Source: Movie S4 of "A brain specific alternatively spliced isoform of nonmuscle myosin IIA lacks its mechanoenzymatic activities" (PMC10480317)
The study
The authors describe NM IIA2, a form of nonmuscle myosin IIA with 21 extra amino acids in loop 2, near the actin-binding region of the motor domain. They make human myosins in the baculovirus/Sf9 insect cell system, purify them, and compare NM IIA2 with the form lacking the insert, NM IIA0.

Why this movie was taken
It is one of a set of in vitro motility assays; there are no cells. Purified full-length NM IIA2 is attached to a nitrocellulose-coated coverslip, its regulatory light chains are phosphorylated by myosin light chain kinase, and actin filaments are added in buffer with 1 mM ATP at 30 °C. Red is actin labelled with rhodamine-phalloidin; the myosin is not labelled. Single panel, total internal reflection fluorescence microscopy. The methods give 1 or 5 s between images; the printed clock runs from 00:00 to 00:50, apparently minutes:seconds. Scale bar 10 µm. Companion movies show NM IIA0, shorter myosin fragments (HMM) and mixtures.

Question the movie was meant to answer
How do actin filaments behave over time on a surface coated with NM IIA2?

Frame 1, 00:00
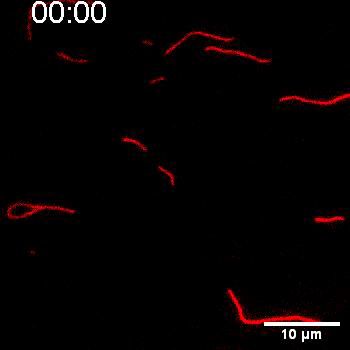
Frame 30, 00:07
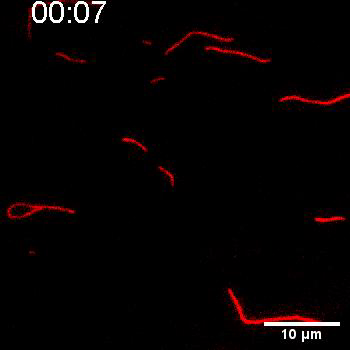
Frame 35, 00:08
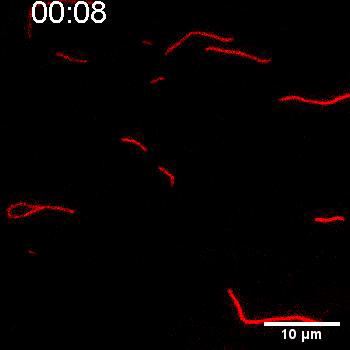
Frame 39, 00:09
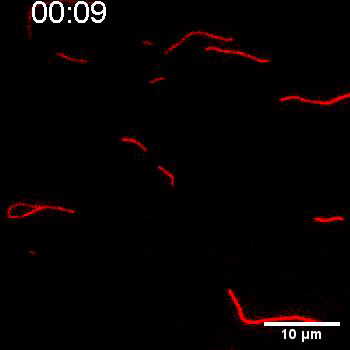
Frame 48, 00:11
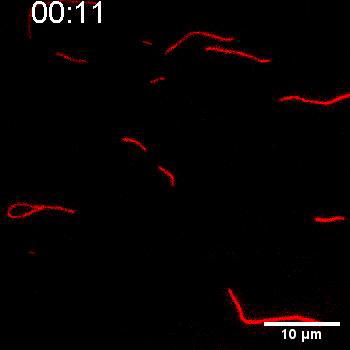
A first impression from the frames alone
Every actin filament is held with no net transport on phosphorylated full-length NM IIA2 in ATP. From the first to the last frame each filament keeps its position and contour. None glides, stalls after a run, slips back, leaves or lands. The behaviour is uniform across filament lengths and present from the start, so it is neither a mixture of moving and stuck filaments nor a rundown during recording. A myosin II that retains actin in ATP but produces no visible travel would act as an anchor rather than a transporter. Whether the cause is the loop 2 insert, inactive heads or incomplete light-chain phosphorylation is not shown here. Other NM IIA preparations glide actin, and the companion NM IIA0 movie does too, which makes an insert effect the leading inference.

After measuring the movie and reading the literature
Spliced myosin holds actin without moving it
On a surface coated with the NM IIA2 form of myosin, all 13 actin filaments in the movie stay bound without moving although ATP is present, which is the result the source paper itself reports and plots.

The cause cannot be tested in this movie: the myosin is unlabelled, and no ATPase, phosphorylation or dead-head test was run here on this protein. What can be tested is whether actin moves, and it does not. In one movie, 13 of 13 filaments or dots shift by at most 50 nm per axis between the first and last five images, and an artificial shift of 264 nm is detected in all 13. Eight with two clean ends, 0.9 to 9 µm long, drift by a median of 0.45 nm per image; creep of 5 nm per image added along the filament axis is recovered in 8 of 8. Slower creep is not excluded. Two dim filaments have noisy ends from signal dropout. Nothing lands or leaves, and about 51 distinct images show that the video is not frozen.

The controls separate cleanly. HMM IIA2 keeps 99.9% overlap with its first image, against 34% for NM IIA0 and 0.5% for HMM IIA0. The two 1:1 mixtures are nearly static.

The best explanation is that NM IIA2 binds actin but the loop 2 insert blocks productive cycling. It rests mainly on the paper: actin-activated ATPase of HMM IIA2 is below a tenth of HMM IIA0, the light chain of HMM IIA2 is phosphorylated, and 35 filaments of the full-length form average 0.93 nm/s. These ATPase and phosphorylation data are for HMM, not full-length myosin. Dead heads are the main rival. The assay includes an unlabelled-actin and ATP step of the kind used to block them, but no actin-ATP sedimentation is described. Methylcellulose is present, yet the shortest tracked filament stays within about 32 nm, so it is probably bound; that is an inference.

None of this is new. The source paper states the result in its title and abstract, cites this movie for it, reports that filaments survive an ATP wash, plots it in Fig. 3 and proposes an anchoring role. The related NM IIB insert was already known to abolish motility, while the NM IIC insert does not. A non-motile Dictyostelium mutant also binds actin strongly.

Two loose ends do not change the conclusion. The frame interval is given as 1, 2 or 5 s in different places. The mixtures creep at about 4 to 6 nm per image, below the plotted 20 nm/s, but on 7 and 8 filaments, with a sign test that static HMM IIA2 nearly matches.

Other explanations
1. ATP-insensitive dead heads pinning actin (about 10%). Against: Methods incubate with 5 µM unlabelled F-actin plus ATP, the standard blocking-actin step (a check used 1 µM); IIA0 made the same way glides; replicates agree. For: Methods describe FLAG purification with no actin-ATP sedimentation; if most heads were inactive, low ATPase and no gliding would both follow, and blocking could be incomplete.

2. Incomplete light-chain phosphorylation of full-length NM IIA2 (about 3%). Against: the HMM gel shift and static HMM IIA2. Unphosphorylated heads would be expected to hold actin poorly (established knowledge). Not tested for full-length.

3. Retention near the surface by 0.7% methylcellulose (about 2%). Methylcellulose is present. Against: the 0.9 µm filament stays within about 32 nm; a free one should slide by diffusion (inference).

4. Frozen or repeated video (<1%): excluded by about 51 distinct images.

5. Creep under 2-5 nm/image: not excluded. It would not change the main reading.

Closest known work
Nearest: PMC10480317 (opened; source). Same movie, same result, same anchoring idea. Nothing is left as new beyond a tighter measurement of one movie.

PMC13158602 (opened in passages; 2026, same isoform): restates the lack of gliding and low ATPase; studies splicing by RbFox.

PMC3535348 (opened in passages; review): NM-2B2, also a loop 2 insert, appears to lack actin-activated ATPase and motor activity (citing Kim et al. 2008, not opened). Differs in paralog. NM-2C2 is instead constitutively active.

PMC5524339 (opened in passages): Dictyostelium G680V myosin II, slow Pi and ADP release, long strongly bound state, virtually no motility. Similar tethering, but a point mutation; trace amounts sped up skeletal HMM sliding, and higher amounts raised non-motile filaments.

PMC6494787 (opened in passages): dead heads obstruct sliding; blocking actin or affinity purification raises the motile fraction. Bears on the main rival.

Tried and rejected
Frozen video: rejected (about 51 distinct images). Stage drift hiding motion: the registration uses the filaments themselves, so it is not an independent check, but filaments of different directions would not all glide by one common shift. Slow creep in S4: slopes are within noise, ends agree in sign in only 5 of 8. Agreement in sign is itself weak evidence of creep: it is 8 of 10 in static S3, where the median slope is 1.33 nm/image, against 6 of 7 in S5 and 7 of 8 in S6. Large end slopes of the loop, clock and scale-bar filaments: path or mask artefacts, replaced by patch registration. S5 split by threshold into 44 images gave about 10 nm/image; resampled by clock it gives about 6. Calibrating the interval from S1/S2 speed: S1 fits 1 s, S2 fits less well; not decisive.

